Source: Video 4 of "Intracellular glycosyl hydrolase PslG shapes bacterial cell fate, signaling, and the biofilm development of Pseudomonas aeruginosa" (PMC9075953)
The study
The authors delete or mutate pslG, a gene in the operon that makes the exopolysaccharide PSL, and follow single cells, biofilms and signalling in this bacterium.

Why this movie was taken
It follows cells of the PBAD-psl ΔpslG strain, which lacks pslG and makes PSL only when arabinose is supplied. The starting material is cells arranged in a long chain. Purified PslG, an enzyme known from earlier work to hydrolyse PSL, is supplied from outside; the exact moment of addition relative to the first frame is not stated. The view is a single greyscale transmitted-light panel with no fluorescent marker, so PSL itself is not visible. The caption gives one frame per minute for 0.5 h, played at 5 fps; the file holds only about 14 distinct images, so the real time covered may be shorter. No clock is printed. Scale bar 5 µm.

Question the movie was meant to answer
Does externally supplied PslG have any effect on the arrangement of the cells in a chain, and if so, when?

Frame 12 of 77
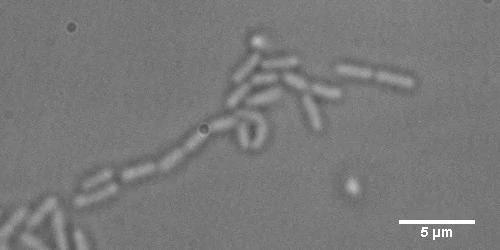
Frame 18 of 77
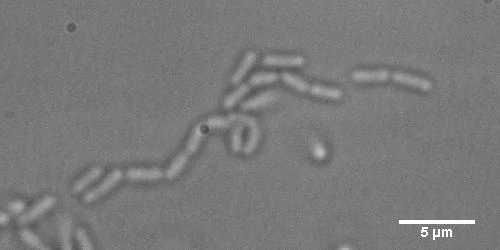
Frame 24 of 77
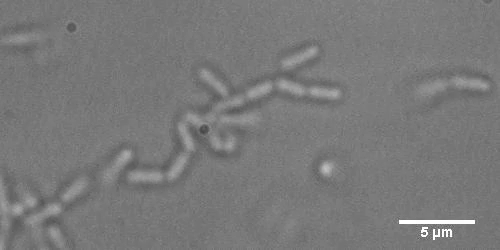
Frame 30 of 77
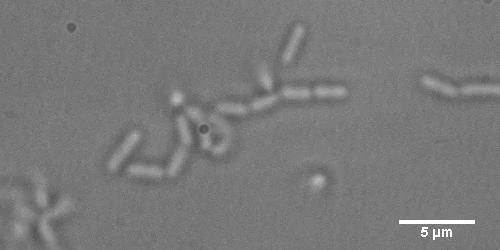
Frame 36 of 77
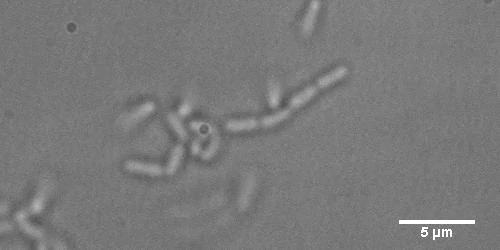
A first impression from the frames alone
Branching rods repeatedly touch other cells at or near a junction between two poles. Seen: the pivoting rod in frame 12 meets the row next to a junction. The tilted rod in 30-36 has its base near the row's middle junction and moves with the row as it swings. The stem of the T in frame 54 meets the meeting point of two rods. In frame 72 a free rod's pole almost meets the three-cell row's inner junction. Contacts on the middle of a cell's side are fewer in the frames supplied. Inference: residual PSL may be concentrated at poles and old septa, making junctions sticky points that hold or recapture a third cell. The notes treat each contact separately; the recurrence is what deserves a second look.

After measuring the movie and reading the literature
Chain-junction contacts not shown to exceed chance
Loose bacteria sometimes touch a chain where two of its cells meet, but in this movie only 5 of 21 measured angled contacts were close to such a meeting point, the share expected if short rods were placed beside the chains at random.

Cells lacking pslG stay joined end to end by the exopolysaccharide PSL, and added PslG loosens the chains. The first reader saw loose rods touching rows near places where two cells meet and suggested that leftover PSL makes those junctions sticky. The two decisive tests of that cause, staining PSL and comparing a strain with intact pslG, cannot be run on these movies. The position test can be run, and it does not show a preference.

The file holds 13 distinct images, about one per minute by Figure 5B, and the lower part of the last image repeats the one before. Of seven hand-checked cases, two are clearly at a junction (frames 12, 72), one is near (30), one is ambiguous (54), two are on a cell's side (36, and 48 which was not listed), and one does not touch (24).

I segmented rods and compared contact positions with non-overlapping rods placed at random by the same rows. Cells are mostly about 2 um long, so 38% of random angled contacts already lie within 1.1 um of a junction. Observed: 5 of 21 angled contacts within 14 px (24%; null 24%) and 9 of 21 within 18 px (43%; null 47%). The same approach recovers the known pole-to-pole chaining (0.73 vs 0.58; 0.89 vs 0.59 in Video 3). It would usually detect a doubling of the junction fraction but miss a small preference, it treats repeated views as independent in the power estimate, and it does not score junctions bent sharper than a right angle.

Video 3 gives 10 of 43 (null 23%) and the first quarter of Video 5 gives 6 of 54 (null 14%). Against my reading, each contains one durable three-pole meeting. In Video 3 the end of one pair reaches another pair's junction and stays for several 5-min images; in Video 5 a T of chain ends lasts about nine images. Junction episodes were slightly longer than side episodes in Video 3 (4.0 vs 3.1 images) and equal in Video 5, but with two junction episodes each this decides nothing.

PSL at septa is in the source paper, which pictures branch-like meetings without comment. Polar adhesion to substrates is known (PMC5856753), and Psl can also coat cells in a helical pattern (PMC2654510).

Seen: loose rods touch rows, sometimes at junctions, in these three movies. Not shown: a preference for junctions. Untested: any role of PSL at those points.

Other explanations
The probabilities below and the 65% above are for the main reason and sum to 1.
1) PSL at septa and poles makes junctions capture or hold a third cell (13%). For: lectin staining shows PSL around septa in pslG mutants; Video 3's pair end reaches another pair's junction by frames 102-108 and is still there at about 144-156, roughly 30-45 min at 5 min per image; Video 5's T lasts about frames 157-205, nine images. Against: no positional enrichment in three movies; PSL is not visible; the Video 5 meeting is between chain ends rather than inside a straight row.
2) Family structure: three-way points are left from folding and sliding in one clone (12%, inference). For: frame 7-12 rod comes from the stack. Against: Video 3's meeting is between separate pairs, and the rod near the row in frame 66 was clear of it.
3) Projection: tilted rods overlap the row in the image without adhering (7%). For: tilted rods in 30 and 36, bright dot in the frame-54 T. Against: the frame-72 cells are in focus.
4) Segmentation or junction definition hides an enrichment (3%). For: sharp kinks excluded, U-shaped cell split. Against: known chaining is recovered.

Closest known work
Nearest, opened: PMC9075953 (source). Same: PSL at septa joins sister cells in this strain, and branch-like meetings are pictured. Different: where third cells attach is not measured. What is left as new is only the negative position test here and the untested idea that a third pole is held longer at a junction.
PMC5856753 (opened): adhesion to the substrate is stronger at old poles in E. coli, with the same trend in P. aeruginosa; cell to surface, not third cell to junction.
PMC2654510 (opened): Psl is anchored in a helical pattern and promotes cell-cell interaction; a Psl-overproducing strain, no chains.
PMC6813494 (opened): PslG in Psl biosynthesis; the words searched gave nothing on cell chains or contacts.
PMC8406328, PMC9243289, PMC6170782: openings seen in searches only; aggregate structure, not junction contacts.

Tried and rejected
All contacts including parallel stacked rods: these lowered the junction fraction, so angled contacts are reported separately. A check printed nothing, apparently because it ran too long; the smaller rerun covers only frames 1-283 of Video 5. The pooled null of a check (main: angled 17% vs 18% within 14 px, 38% vs 41% within 18 px, n=24) was replaced by a frame-matched null with frame bootstrap and the spliced part of frame 72 removed. Dwell times: inconclusive. Staining test and control-strain test: cannot be run on these files.

